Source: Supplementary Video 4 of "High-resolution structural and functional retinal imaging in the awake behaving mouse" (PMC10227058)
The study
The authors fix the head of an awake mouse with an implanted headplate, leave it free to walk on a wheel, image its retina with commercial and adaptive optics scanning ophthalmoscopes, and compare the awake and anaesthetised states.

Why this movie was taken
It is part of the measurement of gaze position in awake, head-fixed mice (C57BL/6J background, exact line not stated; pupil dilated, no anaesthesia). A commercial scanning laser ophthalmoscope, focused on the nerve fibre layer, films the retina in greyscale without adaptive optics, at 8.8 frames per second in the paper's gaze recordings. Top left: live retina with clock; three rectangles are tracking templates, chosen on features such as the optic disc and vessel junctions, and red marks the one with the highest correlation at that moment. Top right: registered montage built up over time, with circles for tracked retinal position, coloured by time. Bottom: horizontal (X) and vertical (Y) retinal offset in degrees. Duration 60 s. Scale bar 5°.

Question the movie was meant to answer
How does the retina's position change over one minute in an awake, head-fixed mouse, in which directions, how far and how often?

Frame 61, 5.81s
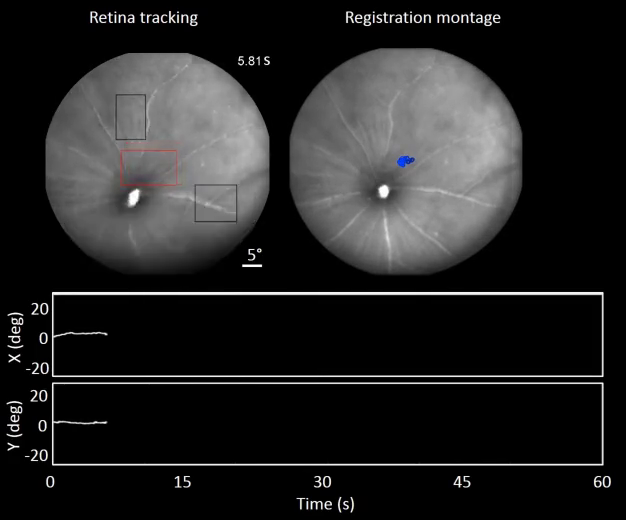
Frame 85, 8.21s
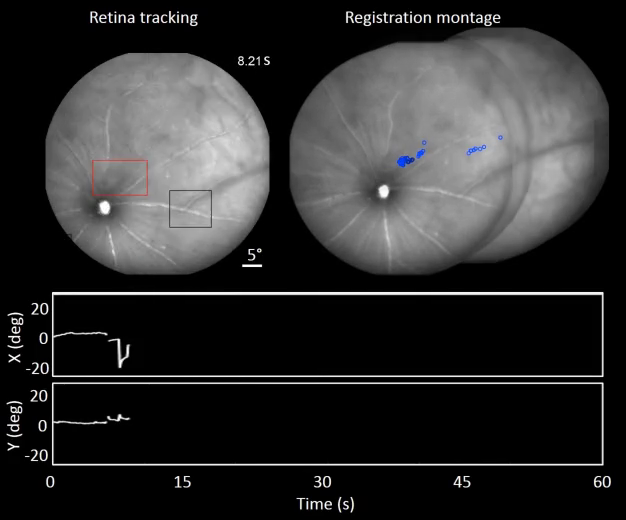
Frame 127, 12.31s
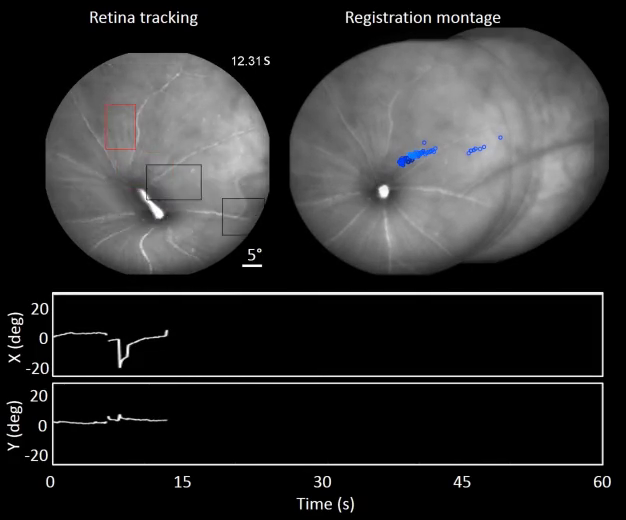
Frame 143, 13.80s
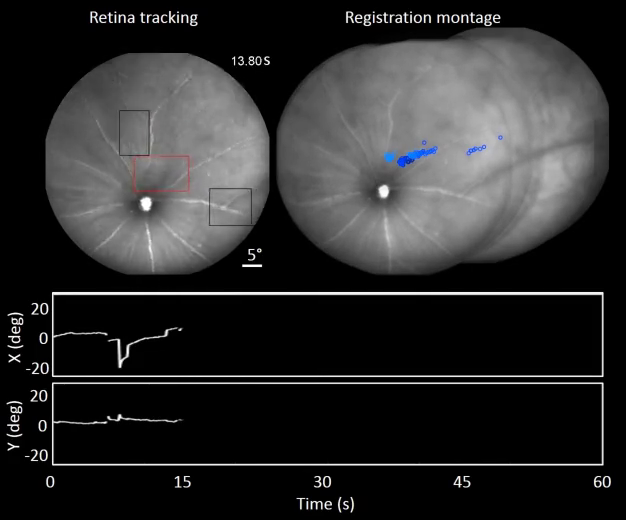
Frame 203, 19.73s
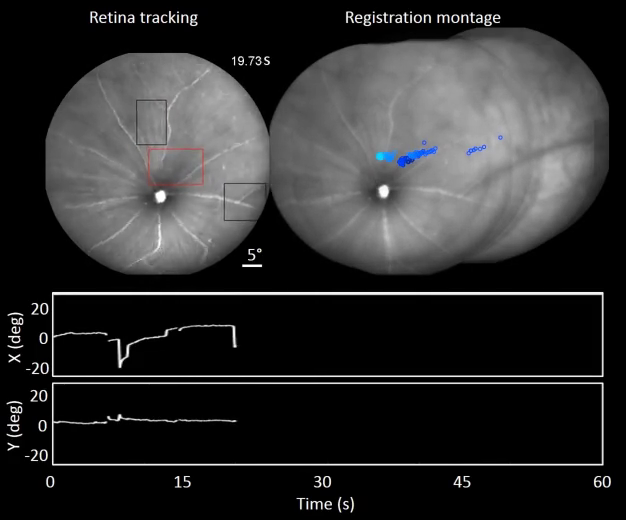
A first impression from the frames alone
Each probable blink throws the retina downward in the field, with separate vertical and horizontal recoveries. Frames: the disc or superior retina is lower in all five darkened scans, by about 1° at the disc (3° superiorly) at 53 s and by nearly 8° at 30.3 s. Vertical offset usually recovers much of its shift within a fraction of a second to about a second. Horizontal shift varies in size and sign: negative at 6, 46 and 53 s, with a net positive shift after 30.3 s. It sometimes persists. Knowledge: retractor bulbi can retract the globe during blinks in rodents, and blinks move the eye in people. Inference: a stereotyped retraction component may be combined with an independent horizontal reset or blink-linked saccade, so blinks may be occasions when gaze is reset. Axial retraction or pupil shift could also move the image without pure rotation.

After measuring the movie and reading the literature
Mouse retina image shifts briefly with each blink
In one awake mouse filmed through the pupil for a minute, the retina dropped in the image at all six blinks (one only weakly) and in five of the six lost more than half of that drop within about a second, while sideways position often stayed changed.

When a mouse blinks, does the eye behind the lid stay put? Two limits first: no lid, pupil or depth record accompanies this film, and on vertical step size alone blinks cannot be told from the three leftward saccades (p = 0.13).

The paper's blink plot, apparently from this recording, marks six blinks: the reader's five and one at 56 s. At all six the optic disc drops in the image, by 4.7, 5.1, 7.2, 4.9, 1.1 and 3.2°, against a scatter of 0.7°. These steps rank 1, 2, 3, 5, 6 and 10 among 305. In five of six, more than half is gone after 1.1 s; the 53 s event is weak and did not recover that fast.

Darkness alone does not produce this. The same shading imposed on unmoved frames gave no added shift in the three partly lit scans, and a known movement was recovered. That control fails in the two darkest scans. At 13.7 s vessels confirm the disc (3.1-4.1° down). At 30.3 s two weak vessel matches confirm a drop (about 5.5°), but disagree with the disc horizontally. The drop persists in the next lit frame.

The retina also twists, which the reader did not report: counter-clockwise by 2-5° in five blinks, slightly the other way at 30.3 s. Saccades twist the image too; the blink excess is clear in four of six, marginal at 56 s, absent at 30.3 s. Partly lit scans shrink by 2-3%. Together this favours real globe rotation, possibly with retraction or altered corneal optics. Retraction and muscle are inference.

Horizontally, the blink scan moves left in five of six and is undetermined in the sixth; a second later it ranges from -9.8 to +4.6°. A brief movement plus a separate gaze change fits, but 'reset' is unproven. Three saccades without darkening also step downward (2.3-3.9°), so coincident oblique saccades remain a serious rival.

The authors removed blink points as untrackable. Their Fig. S4b shows the 6 s spike labelled as mismatch; no passage I found discusses eye movement in blinks. The phenomenon is known in humans, where blinks carry a nasal, downward, extorsional movement; a 1984 paper covers guinea pigs and rabbits by title. What may be new is the mouse case.

One mouse, six blinks, half the frames, unstated orientation, and no independent replicate: Video 2 repeats the same events.

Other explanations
1. Ordinary oblique saccades coinciding with blinks. For: f77, f127 and f407 step down 2.3-3.9° without darkening; leftward saccades also rotate the image counter-clockwise; f571 is mostly a saccade and its excess rotation (-1.5°) is marginal; blink versus leftward saccades p = 0.13. Against: the largest vertical shifts (30.3 and 13.7 s) come with small horizontal disc shifts and return quickly; rotation clearly exceeds the saccade line in 4 of 6. Probability 0.2.

2. Optical shift from retraction, pupil displacement, lid pressure or tear film, without rotation. For: minification. Against: image rotation and shift in lit frames. Sole cause 0.1; contributor plausible.

3. Tracking or shading artefact. For: the two darkest scans fail the control, and at 30.3 s disc and vessels disagree horizontally. Against: null shading controls in three scans; vessels agree with the disc at 13.7 s; shifts persist in lit frames. Probability 0.05.

4. Raster distortion from motion during the roughly 0.11 s scan. Explains part of the superior-versus-disc difference at 53 s, not the within-row tilt, x-scale change or later frames. Contributor only.

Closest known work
Nearest opened: PMC5012861 (passages). Human search coils show a transient nasal, downward, extorsional movement with blinks, plus a separate torsional resetting movement. Same: transient with torsion plus a separable component. Differs: human; the lasting component there is torsional, here horizontal; vertical direction may be opposite. It cites Evinger et al. 1984, 'Blinking and associated eye movements in humans, guinea pigs, and rabbits', known to me here by title only.

What is left as new: a spontaneous-blink case in the awake mouse, seen on the retina itself.

PMC10466800 (opened, passages): review of human blinks; no mouse eye-movement data found.
PMC8747496 (opened): head-fixed mouse saccades; no match for blink, eyelid or retract.
Abstract or listing only: PMC5715028 (human blink resetting in horizontal and vertical), PMC3522602 (blinks perturb collicular saccades), PMC4811530 (3D video-oculography in mice).

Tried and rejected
- First disc tracker locked on the scale bar and frame; fixed in a check.
- Shading as cause: rejected for three scans; control fails for f141 and f311.
- Vertical shift as by-product of horizontal position: slope -0.035°/°, r = -0.2.
- Blinks versus leftward saccades on vertical step size: not separated, p = 0.13, n = 3.
- Lower-left retinal patch: failed to match in every blink pair.
- Horizontal shift at 30.3 s: disc (-0.4°) and vessels (+3.1 to +5.4°, weak match) disagree, so undetermined; I therefore do not claim that no blink scan is rightward.
- Video 2 as replicate: same blink frames.
- Video 3: large inter-frame changes near f259 and f789 but no lid closure in kept frames viewed. Video 1: sampled sparsely.
- Even-numbered frames were unavailable, so full closure was not always sampled; Video 2 f203 shows the dark scan between f61 and f63.

